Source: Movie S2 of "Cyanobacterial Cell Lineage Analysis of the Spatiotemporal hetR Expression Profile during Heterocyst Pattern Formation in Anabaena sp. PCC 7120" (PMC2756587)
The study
Anabaena is a filamentous cyanobacterium that, without combined nitrogen, forms specialised nitrogen-fixing cells (heterocysts) among its vegetative cells. The authors follow single filaments under the microscope to trace cell divisions, hetR gene expression and pigment fluorescence, and ask how the positions of heterocysts are chosen.

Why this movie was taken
It is one of two example filaments grown in a shallow agar microchamber (200×200×8 µm) in nitrogen-free medium at 30°C. The strain carries gfp driven by the hetR promoter; hetR is a gene essential for heterocyst development. Three panels show the same field: left, bright field (cell shape); middle, PhetR::gfp signal (hetR promoter activity); right, phycobilisome fluorescence (light-harvesting pigment). Images were taken about every hour; the printed number is hours after nitrogen step-down, from 0 to 72. Scale bar 45 µm.

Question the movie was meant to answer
How do growth, cell shape, hetR promoter activity and phycobilisome fluorescence change in individual cells along one filament after nitrogen removal, and when and where do heterocysts appear?

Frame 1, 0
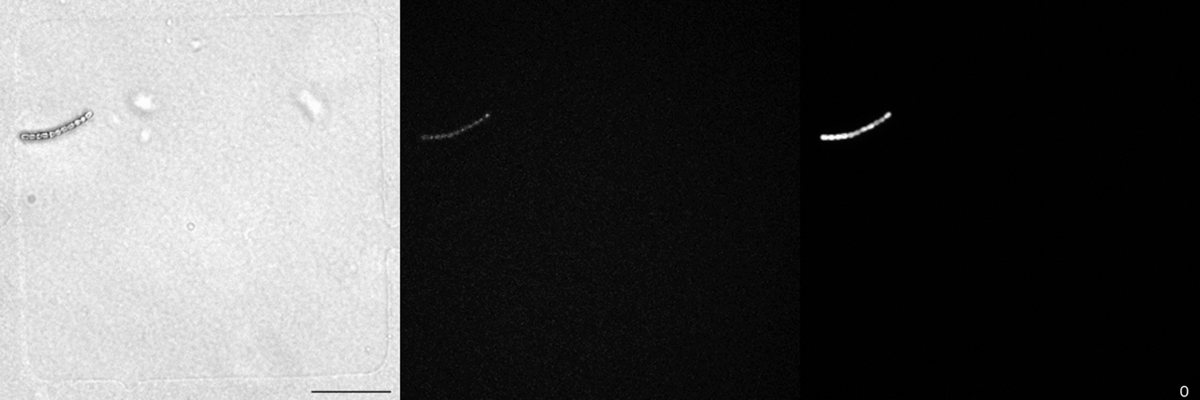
This short Anabaena filament is still a chain of vegetative cells, all photosynthetic and none visibly committed to becoming a heterocyst. Its roughly dozen cells, together about 40 µm long, share a continuous outer envelope and, as known from other work, exchange metabolites and signals with their neighbours. Vegetative cells fix carbon and evolve oxygen, which destroys nitrogenase. Without combined nitrogen, some cells therefore differentiate into non-dividing, oxygen-poor heterocysts that feed fixed nitrogen to the others. In the established model, nitrogen starvation raises 2-oxoglutarate, NtcA helps switch on hetR, and HetR reinforces its own expression, while PatS- and HetN-derived inhibitors restrain neighbouring cells.

The movie asks which cells raise hetR promoter activity, and how that relates to their divisions and position. Right at step-down, PhetR::gfp is only weak along the whole chain, slightly stronger in the terminal cell farther from the chamber wall. This is probably basal expression, perhaps with some pigment autofluorescence, and one brighter end cell does not yet predict a heterocyst. Phycobilisomes fluoresce strongly in every cell, so the antenna, also a nitrogen store, has not been dismantled. Several cells look constricted or closely paired, suggesting recent or ongoing division, and the surrounding chamber leaves ample room for growth.

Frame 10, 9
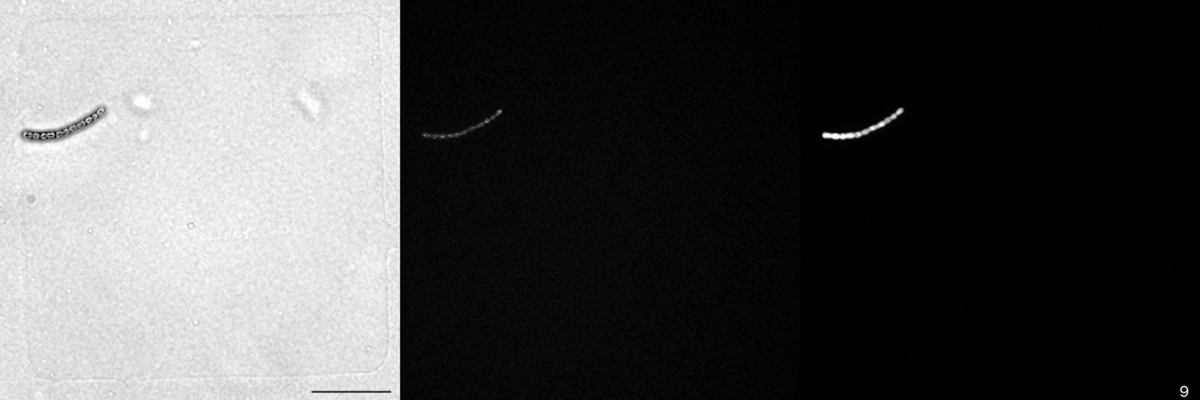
The filament is still growing nine hours after losing combined nitrogen, with no cell yet visibly set apart as a future heterocyst. It has lengthened by about 15%, to roughly 50 µm. Nearly all of this came after the first 3–4 hours, so the cells probably paused to adjust to the step-down before elongating again. Growth in Anabaena is spread along the chain; the wall-side end stays put while the free end is pushed outward, probably because the wall or agar resists movement. New divisions are hard to count at this resolution.

Without functioning heterocysts, this growth probably draws on nitrogen recycled inside the cells. Phycobilisomes are a known source, but their fluorescence remains strong in every cell, so any breakdown is partial or masked by the bright display. PhetR::gfp stays weak throughout, and the free terminal cell's slight early lead has not grown. Promoter activation may already have begun, since GFP must accumulate and mature before it shows. The darker cell outlines could be a focus change, not envelope thickening.

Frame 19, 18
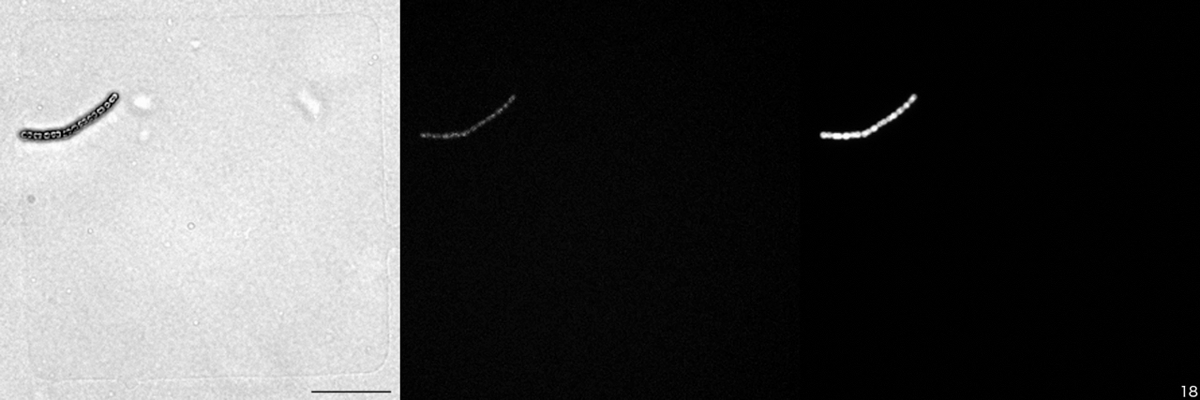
Eighteen hours after step-down the filament is still growing as vegetative cells, and none has visibly become a heterocyst. It has lengthened by roughly another 20%, to about 60 µm, slowly at first and somewhat faster toward the end. The free end again does most of the moving, while the wall-side cells hold their place. A bend has sharpened mid-chain, probably because pushing from elongating cells meets resistance. Cells in the outer half look more distinctly beaded, consistent with septation, but divisions cannot be assigned securely.

PhetR::gfp remains weak and nearly even along the chain, and the free terminal cell has no growing lead, so its early brightness was a poor predictor of fate. In bulk cultures, patterned hetR expression usually appears well before 18 hours; this filament seems late, perhaps because internal nitrogen reserves or residual nitrogen in the agar delay the starvation signal. Phycobilisome fluorescence stays strong in every cell, so no cell shows the pigment loss expected of a maturing heterocyst.

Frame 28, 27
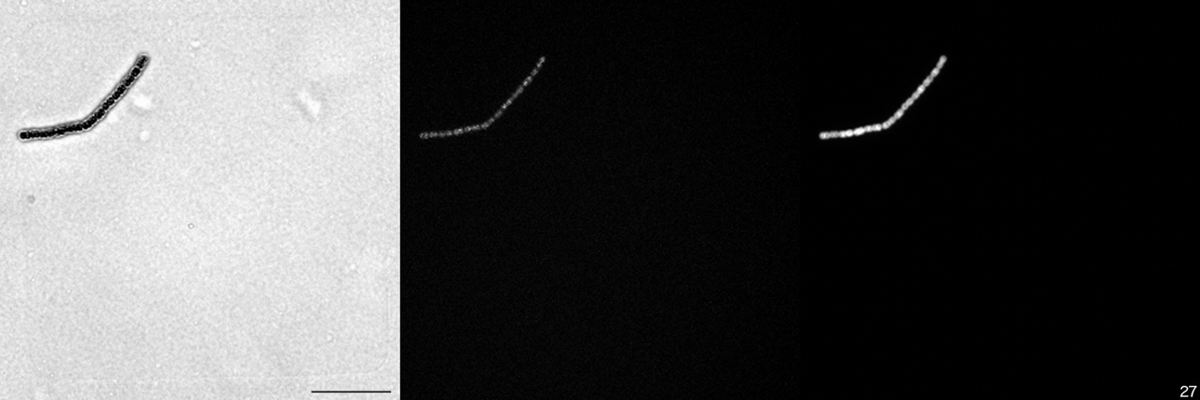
The filament is now growing faster while all its cells still look vegetative. It lengthened by about 40–45% in nine hours, from roughly 60 to 87 µm, well above the previous relative rate. The segments on either side of the bend lengthened in similar proportion, so growth is spread along the chain. This refines my last note: only the wall-side end is anchored, and its neighbours are elongating too. Such growth without visible heterocysts suggests the cells still draw on internal or residual nitrogen.

Phycobilisome fluorescence is becoming less even and somewhat weaker in the outer segment by 27 hours. Because this spans many cells, it probably reflects partial pigment breakdown, or dilution by growth, rather than one differentiating cell; a focus shift in the last frame may contribute. PhetR::gfp is slightly stronger on average, but it varies from bead to bead about as much as it did at 18 hours. Cells are therefore not visibly diverging in promoter activity, and none holds a clear lead.

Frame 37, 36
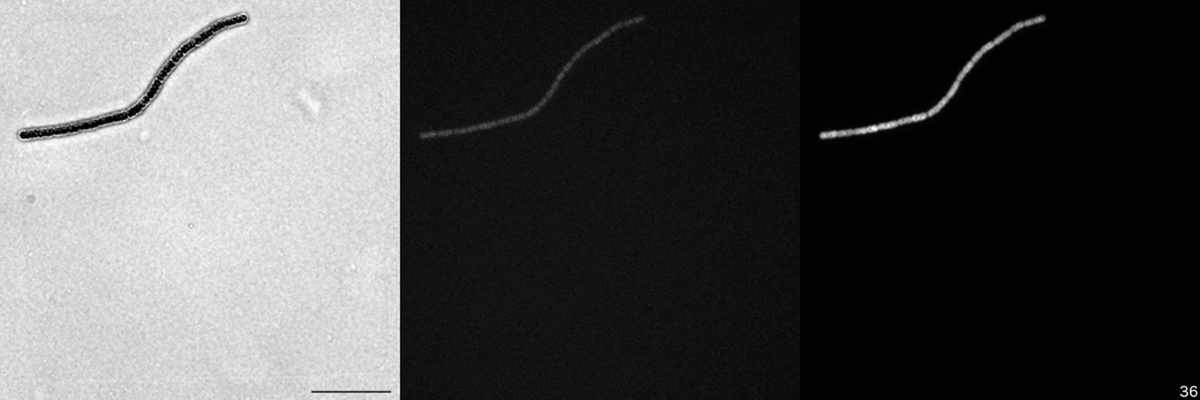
The filament has entered its fastest growth so far, still without a visible heterocyst. It lengthened by about 70%, from roughly 87 to 150 µm, a doubling time near 11–12 hours. Both sides of the bend stretched in similar proportion, so cells all along the chain are elongating and presumably dividing. From about 32 hours the outer part curves into an S as its tip turns aside, probably deflected by the chamber wall while the cells behind keep pushing.

Phycobilisome fluorescence has become dimmer and grainier, mainly after 30 hours, with the brightest patches nearer the anchored end. Dilution by rapid growth, nitrogen recycling, or both could explain this; no single cell has gone dark as a maturing heterocyst should.

PhetR::gfp remains low, and no cell takes a lead. Its beaded look persists to 34 hours and then smooths abruptly at 35 hours, exactly when the background rises. The smoothing is therefore probably an imaging change and does not show that cells have become more alike. Such fast growth makes residual or stored nitrogen more plausible, but does not identify the source.

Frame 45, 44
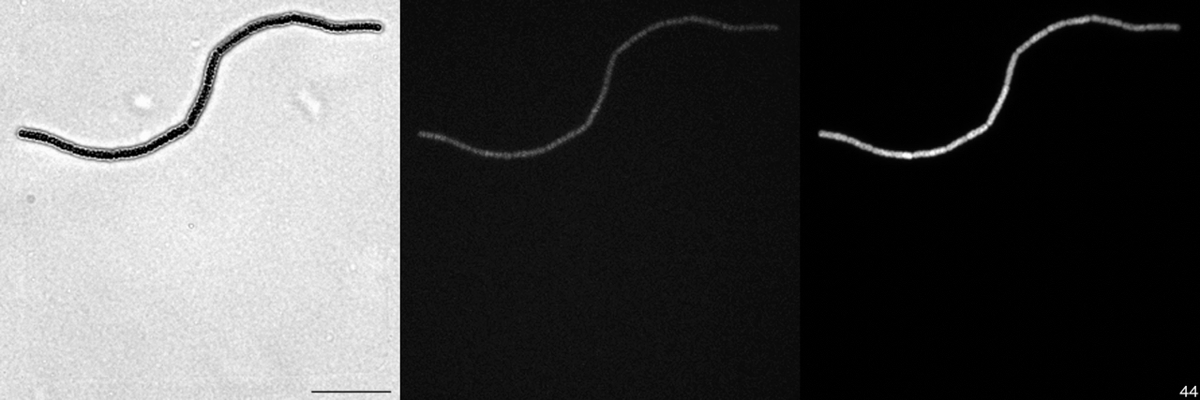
The filament keeps growing exponentially and now buckles because both its ends are blocked. It lengthened by about 60%, from roughly 150 to 245 µm, so the doubling time is still near 11–12 hours. The free tip apparently reached the opposite chamber wall by about 43 hours. In the next hour the tip barely moved, and the elongating cells instead pushed the inner half sideways and sharpened the mid-chain bend. That bend had nearly straightened before re-forming about two-fifths of the way along, as before, so the same cell junction is probably acting as a hinge between segments growing at similar rates.

Phycobilisome fluorescence stays brighter in the inner half. One bright patch keeps its relative position, perhaps a lineage retaining more pigment, while cells toward the tip are dimmer as a group. Uneven illumination across the chamber could exaggerate that end-to-end difference. No cell has lost its pigment. PhetR::gfp remains low, and its bead-to-bead variation at 44 hours is no greater than in the preceding hours, so no heterocyst is identifiable yet.

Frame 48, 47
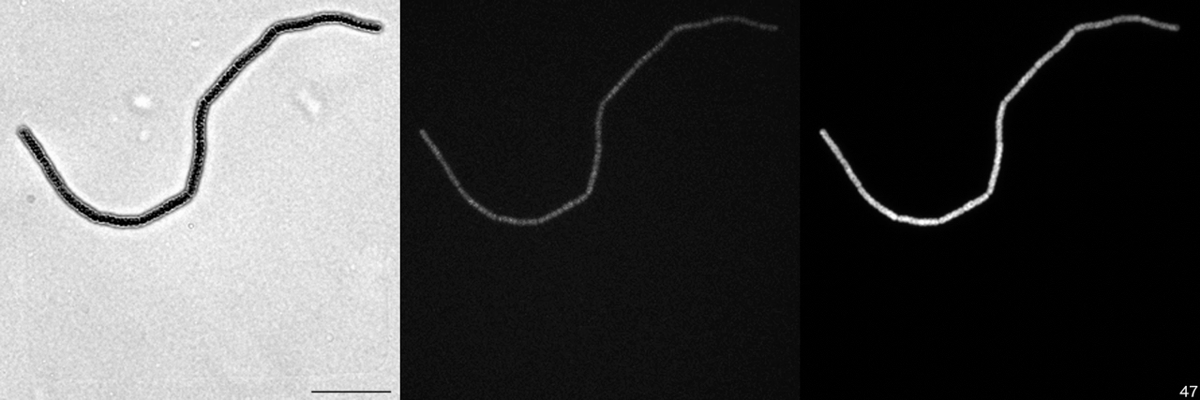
The filament is still growing as one uninterrupted chain of vegetative cells, and with both ends blocked, almost all the new length goes into buckling. It lengthened by about 20% in three hours, from roughly 245 to 295 µm, so the doubling time remains near 11 hours and the compression has not visibly slowed growth. The ends stayed put while the loop in the inner half was pushed sideways by nearly 40 µm, fairly steadily.

The kinks kept their relative positions, about 40%, 60% and 80% of the way along. This supports the hinge idea: they probably mark particular cell junctions, between segments that elongate at nearly equal rates. No segment shows the local arrest of growth that a cluster of differentiating cells might cause.

Phycobilisome fluorescence still falls off toward the outer tip, with no dark cell. PhetR::gfp stays low and follows a similar gradient. Uneven illumination across the chamber, or some pigment autofluorescence in the reporter channel, could produce this shared gradient, so it need not mean lower promoter activity there. No cell stands out as a proheterocyst.

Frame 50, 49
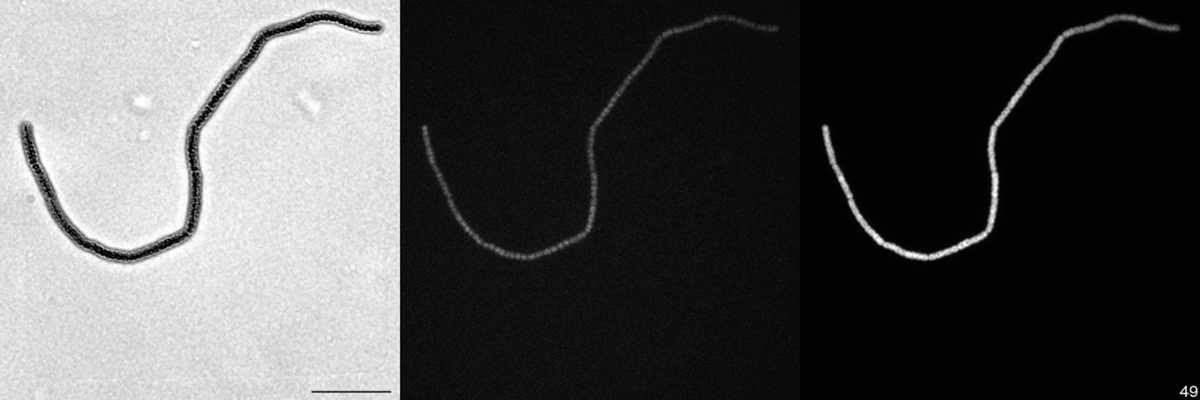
The filament still grows as an unbroken chain of vegetative cells, adding roughly 12% in two hours, from about 295 to 330 µm. The implied doubling time, about 11–12 hours, is unchanged within measuring error, so nitrogen supply probably still supports growth even two days after step-down. The two ends barely shift, and the elongating cells push the inner loop about 20 µm farther sideways, steadily. The inner terminal stretch swings around its nearly fixed tip, so that tip acts more as a pivot than a rigid anchor.

The three main kinks keep their relative positions, and a gentler bend is appearing between the first two, probably another junction yielding to compression.

PhetR::gfp and phycobilisome fluorescence look more beaded from cell to cell, but bright-field outlines change too, so focus may explain much of this. Both signals still decline toward the outer tip. No cell combines sustained high hetR promoter activity with pigment loss, so no proheterocyst is identifiable.

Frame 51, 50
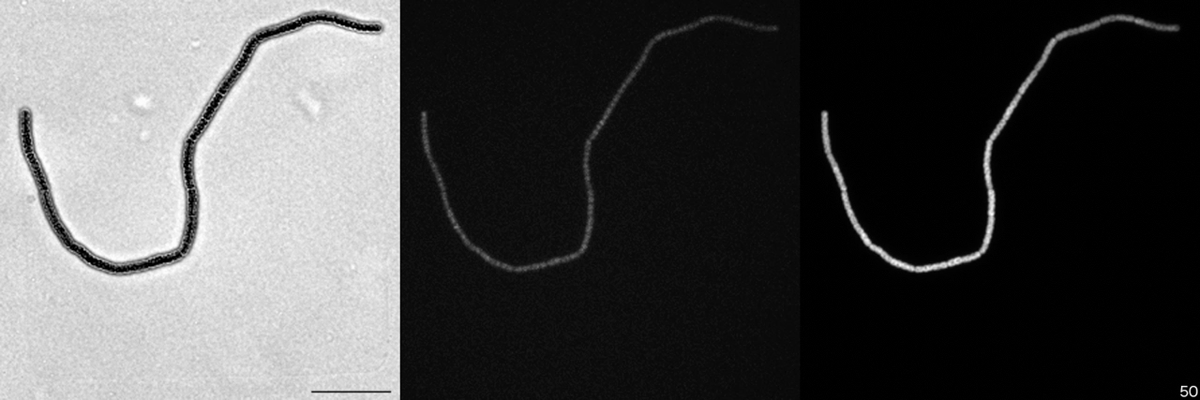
The filament keeps growing as unbroken vegetative cells, but its inner end has begun to yield to the compression. It lengthened by roughly 7% in an hour, from about 330 to 350 µm, close to the earlier doubling time. The inner tip advanced about 7 µm, and a new bend appeared just behind it, leaving the last cells in line with the nearby chamber wall. Those cells were probably turned by the wall and now slide along it, so the tip is neither a fixed anchor nor just a pivot. The loop still bulges outward, so sliding relieves only part of the push.

The main kinks keep their relative positions, and the gentler bend persists about halfway along, as expected if all these segments elongate similarly.

PhetR::gfp is slightly dimmer and less beaded, so the 49-hour beading was probably not emerging patterned expression. Phycobilisome fluorescence persists throughout, with no identifiable proheterocyst.

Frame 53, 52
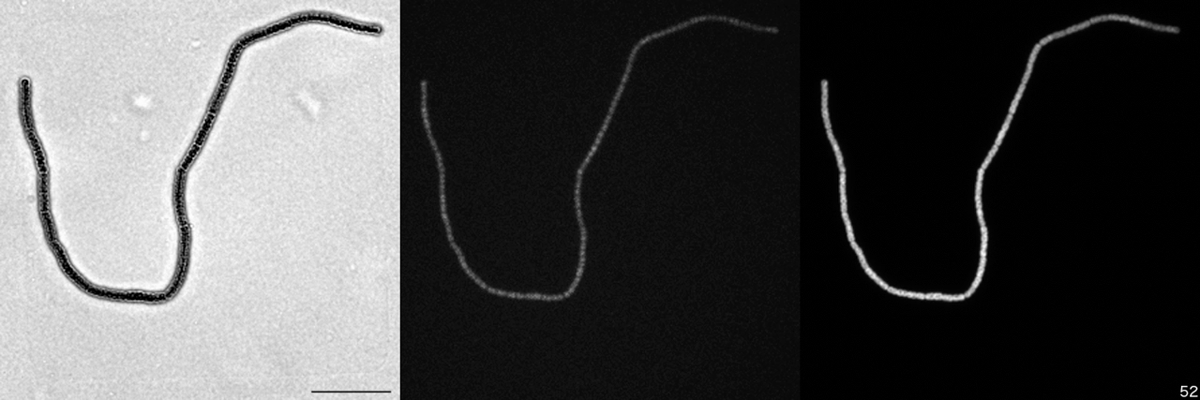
The filament is still growing as unbroken vegetative cells, and it now relieves compression alternately by sliding and by buckling. It lengthened by about 14%, from roughly 350 to 400 µm, so the doubling time remains near 10–11 hours. In the first hour the inner tip slid about 13 µm along the nearby wall while the loop bulged only about 4 µm. In the second hour the tip advanced only about 3–4 µm and the loop was pushed out about 12 µm. This resembles stick-slip, probably because friction with the wall or agar varies, while the cells elongate steadily.

The main kinks keep their relative positions, and the inner arm is developing further bends. Several coincide with pale lines across the chain, probably septa, which strengthens the case that cell junctions act as hinges.

PhetR::gfp remains low, with mild beading no greater than earlier fluctuations, and no cell has lost its phycobilisome fluorescence, so no proheterocyst is identifiable.

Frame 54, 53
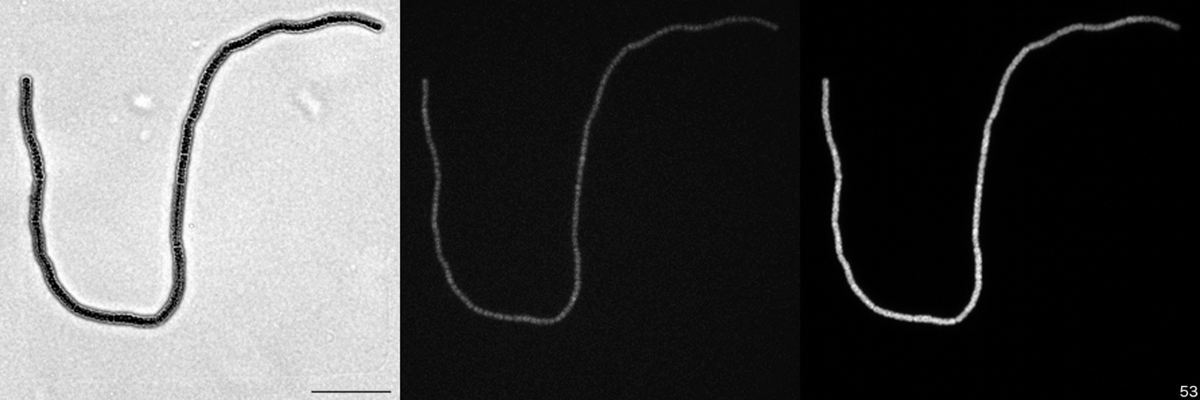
The filament is still growing as unbroken vegetative cells, and in this hour both tips stay put, so the cells relieve the compression entirely by bending. It lengthened by roughly 7–8%, from about 400 to 430 µm, in line with the recent rate. The loop bulged about 14 µm farther and the inner arm bowed toward the nearby wall, its small bends sharpening. This fits the sticking phase of the stick-slip I proposed.

The kink about 60% of the way along straightened and the one near 80% relaxed into a curve, while new shallow bends formed near the outer end and at a pale septum in the outer arm. My earlier view of the kinks as persistent hinges was therefore too strong: many cell junctions can probably flex reversibly as the load shifts, though the bend near 40% endures.

PhetR::gfp remains low without a standout cell, and phycobilisome fluorescence persists throughout, still dimmest toward the outer tip. No proheterocyst is identifiable.

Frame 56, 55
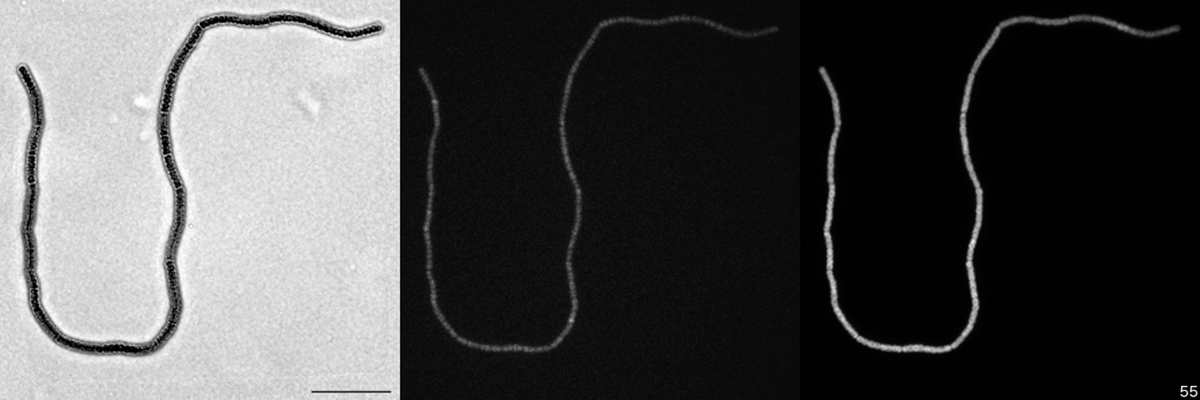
The filament is still growing as one unbroken chain, lengthening about 17% in two hours, from roughly 440 to 515 µm. Compression has not slowed its cells; their doubling time, about 9 hours, is if anything shorter than before. In the outer arm, a stretch between two recognisable pale septa lengthened by about 15%, directly supporting growth distributed along the chain.

The cells absorb this length in many shallow bends. The outer arm becomes wavy, turning at those septa, and the cells behind the nearly fixed outer tip curve aside, probably where load exceeds local stiffness. The loop advances about 5 µm, then 10 µm, while the inner tip swings and slips about 2 µm, then 4 µm. Buckling and slipping therefore rose together, which weakens my stick-slip alternation.

Two cells now lead their neighbours in PhetR::gfp, one near the inner tip and one at the loop's outer corner. Each lead grows steadily over three frames, from about 1.5–1.6 times the local level at 53 hours to about 1.8 times at 55. This is probably early promoter activation, but neither cell has lost its phycobilisomes, so they remain candidates only.

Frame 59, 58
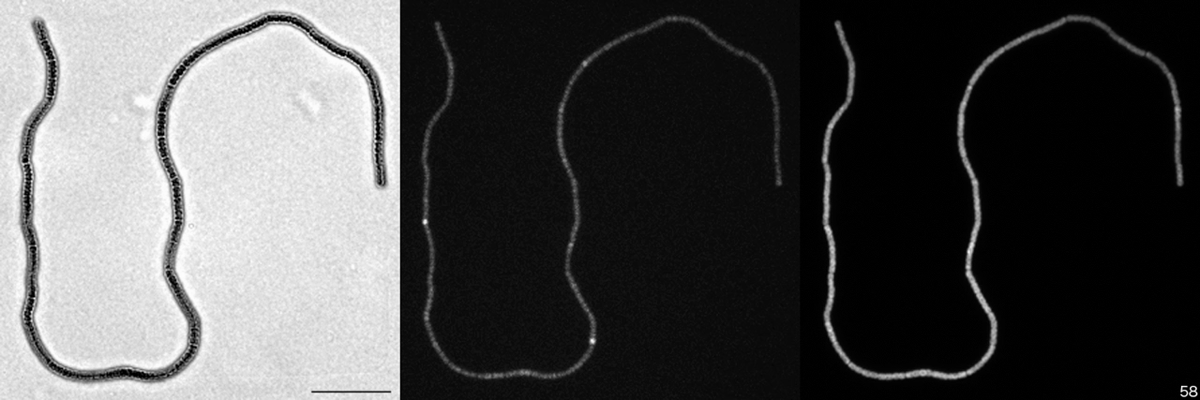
Two separated cells are now switching on the hetR promoter, the first convincing sign of heterocyst patterning here. PhetR::gfp in one cell along the inner arm and one at the loop's outer corner rises progressively from 56 to 58 hours, to about three times the level of neighbouring cells. This probably reflects HetR reinforcing its own expression while inhibitors restrain neighbours. Both keep their relative positions, about 18% and 45% along the chain, so the same cells or lineages are probably involved. They lie about 180 µm apart, probably several dozen cells, so the pattern is still sparse. My 55-hour candidate near the inner tip has faded. An outer-arm cell rises from about 57 hours to roughly twice its neighbours at 58, but remains provisional.

Neither bright cell has clearly lost phycobilisome fluorescence, so they are probable early proheterocysts, not mature heterocysts. The filament lengthens about 26%, to roughly 650 µm, without slowing, and its outer tip, freed from its blocked position, turns and slides along the chamber wall.

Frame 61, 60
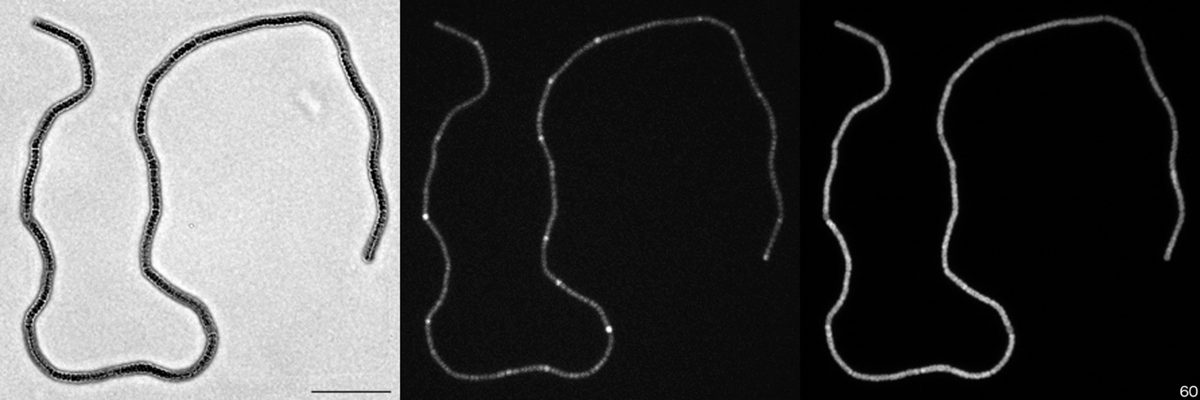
The filament now turns its sparse hetR activation into a repeating pattern, and the first cells begin losing antenna pigment. The two probable proheterocysts, about 18% and 45% along the chain, keep their PhetR::gfp lead. Their phycobilisome fluorescence starts to drop below that of their neighbours at 59 hours, and by 60 the inner-arm cell has fallen to about 60% and the loop-corner cell to about 70%.

The provisional outer-arm cell persists, and roughly fourteen further cells stand out by 60 hours. Most already exceed their neighbours by half or more at 59, so activation spreads almost together along the chain. Over the inner two-thirds they lie mostly 20–70 µm apart. The outer segment looks dim in both fluorescence channels, but several cells there stand out from their own neighbours just as early, so that segment does not clearly lag. Single cells separated by dim neighbours fit local HetR self-amplification with lateral inhibition, though the frames do not show the inhibitors.

The filament still lengthens about 17%, to roughly 765 µm. Its outer tip slides along the wall mainly in the first hour, and the inner arm sharpens its bend at the bright cell, perhaps a more flexible junction.

